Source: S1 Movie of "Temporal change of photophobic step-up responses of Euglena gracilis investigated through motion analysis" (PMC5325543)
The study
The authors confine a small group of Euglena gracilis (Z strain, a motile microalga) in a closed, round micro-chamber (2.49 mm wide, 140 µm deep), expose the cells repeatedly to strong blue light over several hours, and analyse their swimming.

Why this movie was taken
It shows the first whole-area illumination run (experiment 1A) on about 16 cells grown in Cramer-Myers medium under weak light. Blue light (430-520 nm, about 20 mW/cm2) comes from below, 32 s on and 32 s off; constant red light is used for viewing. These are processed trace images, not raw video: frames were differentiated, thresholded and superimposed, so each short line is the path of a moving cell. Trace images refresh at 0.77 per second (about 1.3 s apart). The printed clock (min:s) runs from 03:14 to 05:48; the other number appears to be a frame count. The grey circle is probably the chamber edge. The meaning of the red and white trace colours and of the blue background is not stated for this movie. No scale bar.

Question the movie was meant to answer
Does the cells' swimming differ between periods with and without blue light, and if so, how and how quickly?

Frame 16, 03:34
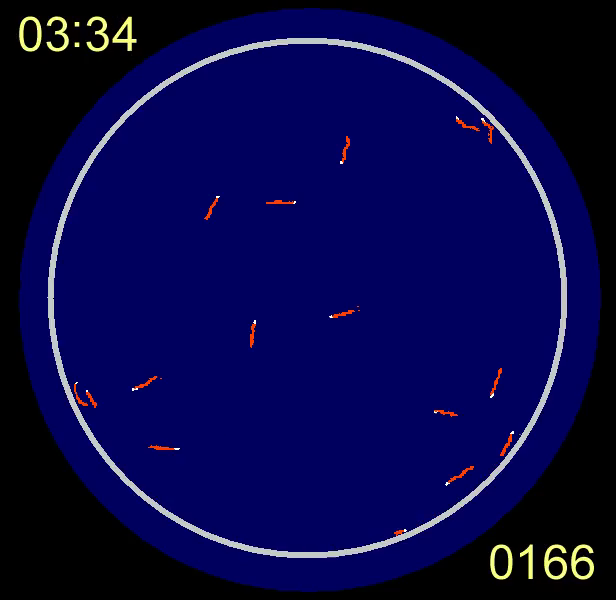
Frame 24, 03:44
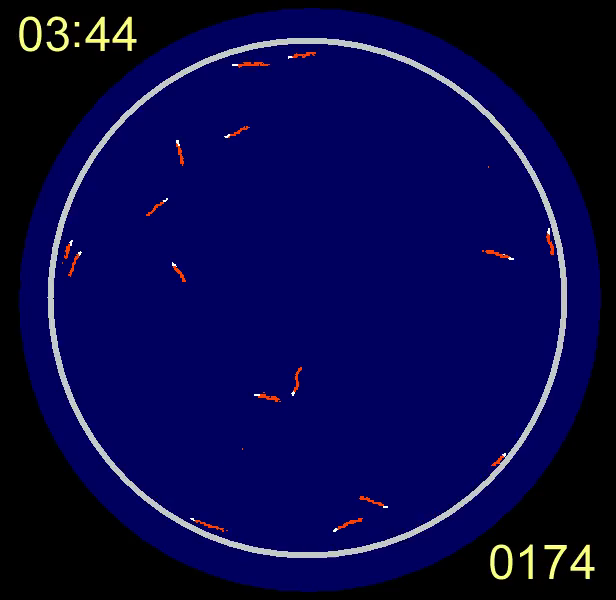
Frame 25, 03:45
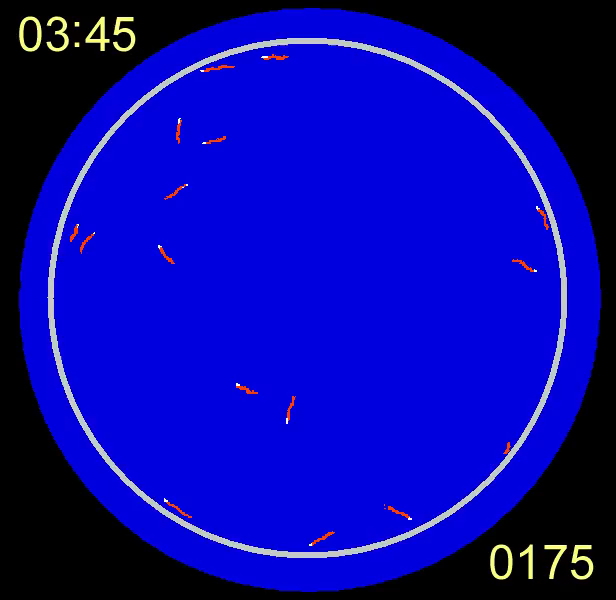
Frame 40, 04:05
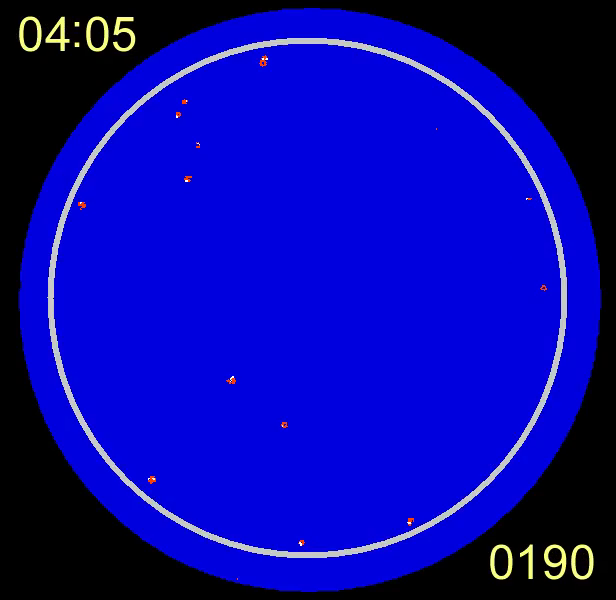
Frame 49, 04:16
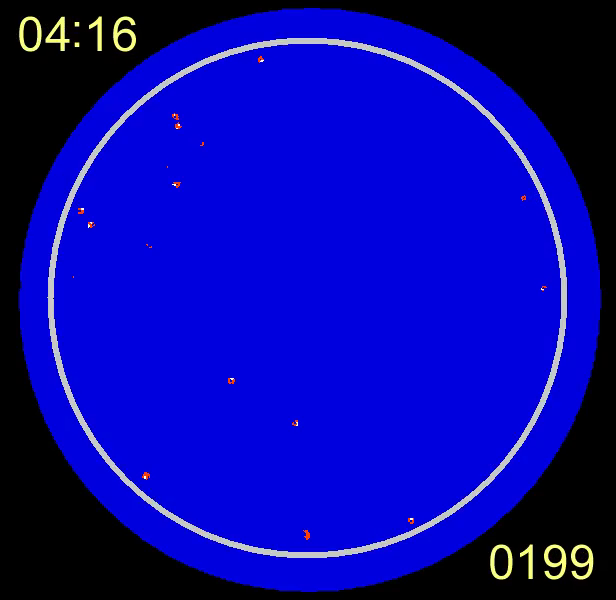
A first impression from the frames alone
One cell is slow before light, nearly still in both light phases, and late to restart. Seen: linking positions on the contact sheets, the slow rim cell of the first dark period (about 55-60 µm/s, neighbours about 100) appears to stop at light-on exactly where a cell then fades from view at about 04:00. A compact trace reappears there at 04:42 and moves off only at 04:50. After the second light-on it stops a little further along the wall and is the cell that registers only intermittently. The notes describe these as separate events. Inference: they are probably one individual with a weak flagellar drive. Weak forward swimming would then go with weak turning, and slow restart may reflect beat strength rather than sensor state. The interior cell that vanished in the first light phase was also among the last to recover, so depth of arrest may predict lag. That cell swam at a normal pace before light, so baseline speed alone is not enough.

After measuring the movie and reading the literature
One slow Euglena restarted late, but only once
One Euglena cell that swam at about 60% of the usual speed spun briefly in blue light, nearly stopped and restarted very late, but two other cells restarted just as late without having been clearly slow, and after the next flash this cell was not exceptional, so weak swimming is not shown to cause late restart.

Could one weak-swimming Euglena explain three separate oddities in this movie: a slow rim swimmer, a spot that fades in blue light, and a cell that restarts late? The decisive tests, imaging the flagella and following every cell over all fifteen pulses, cannot be done from these trace images. The tests that can be done mostly fail to support the common cause.

The three oddities are one individual. It can be followed along the bottom rim to the right-hand wall, where it stops, fades, reappears and stops again in the second flash. Before the first flash it is the slowest cell in 3 of 3 windows of 9-11 tracked cells, at about 60 um/s against medians near 95. After the second flash it crosses open chamber at 64 um/s, so the wall is not what slows it, but it is then third slowest of 14 because others have slowed too.

In the first flash it spins for about 14 s and then nearly stops. One interior cell does the same after ordinary swimming and ordinary spinning. In the second flash the slow cell keeps registering, and its faintness is partly artificial: the grey ring is painted over traces where it sits.

Its restart is very late once, 25-32 s after light-off. Two of about 16 other cells were as late or later. One is the interior cell; the other, at the left wall, never faded and kept turning for most of the dark period. After the second flash the slow cell took 10.4 s against a typical 7.8 s, tied with two others. Arrest depth and lag correlate in the first cycle only because of the two fading cells, and that set omitted the non-fading late cell. In the other direction, the slow cell has the smallest spot in both flashes, speed and lag correlate in the second cycle (with contaminated speeds), and the authors' Fig 6b, read by eye, hints that slower cells move less in light.

The paper holds much of this already: per-cell speeds for this very pulse, exclusion of under 10% irregular cells, slow recovery and resting cells in other lines, and flagellar strength as a source of variation. Figs 1-8 were opened; none shows restart per cell. Beat-state switching offers sensor adaptation as another clock.

Seen: one well-tracked slow cell, a delayed near-stop in two cells, three late restarts. Untested: every cause. Weak drive as the common reason rests on one cell in one of two pulses.

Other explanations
(1) One weak flagellar drive causes slow swimming, weak turning and late restart (about 15%). For: smallest spot in both pulses; raw spot area vs lag rho -0.63 (p=0.03, n=12; this set leaves out the non-fading late cell at the left wall, which would count against it). In cycle 2 pre-pulse speed vs lag -0.74 (p=0.01, n=12), but this includes two cells barely moving before that pulse and some mixed identities. Authors' Fig 6b squares, read by eye: dark vs light speed rho 0.59 (p=0.04, n=12), in the direction of this rival. Against: without the two faders, area vs lag -0.35 (p=0.31, n=10), speed vs area 0.13 (p=0.68, n=12), speed vs lag -0.12 (p=0.75, n=10); small samples could miss a modest effect. Cycle 2 area vs lag -0.28 (p=0.29, n=16). 
(2) Wall contact (about 7%). For: 2 of 3 late cells are near the wall. Against: slow in open chamber; radius does not predict area or lag; the interior cell is the latest. 
(3) Threshold or ring artefact (about 10%). For: differencing cannot draw a motionless or symmetrically spinning cell; the ring masks light 2. Against: in light 1 the cell is at radius 244-247, inside the ring, while neighbours stay bright. A rounded cell spinning without contrast is not excluded. 
(4) Two different cells (under 3%). Against: nothing arrives at or leaves the site in frames 37-68; two passing swimmers carry on.

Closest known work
Nearest, opened: PMC5325543 (source). Same cells; speed without vs with light per cell, slow recovery, resting and irregular cells, flagellar strength as a source of variation. Left as new: one cell followed across two pulses, the delayed near-stop after rotation in 2 cells, and per-cell restart lags. 
PMC11588070 (opened by passages): Euglena switches between two beat states on light steps with slow back-switching; a sensor-adaptation alternative; the passages read do not relate restart to speed. 
PMC4838927 (opened by passages, same group): resting Chlamydomonas activated by blue light; cites the 2014 transient-freezing paper. That paper (Plant Cell Physiol. 55:1704) was not found in the open collection and its content is unchecked. 
PMC9986316 (abstract only): speed distributions, not restart. Other searches returned nothing closer.

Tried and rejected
Automatic linking swapped identities at the frame-20 crossing and gave a neighbour the slow cell's speed; corrected by eye before the corrected statistics. Lags of 0.0 or 29.9 s at crowded sites were tracking errors and dropped. My first draft called the cell slower than its neighbours throughout; the ranked check shows that holds in dark 1 but not uniquely after light 2. Dark 2 gives almost no speed for it (frames 73-75 only). The late cell at the left wall was missed in the first correlation and weakens it. S2 is unsuitable as a replicate. All identities across both pulses were not linked because crossings make that unreliable.

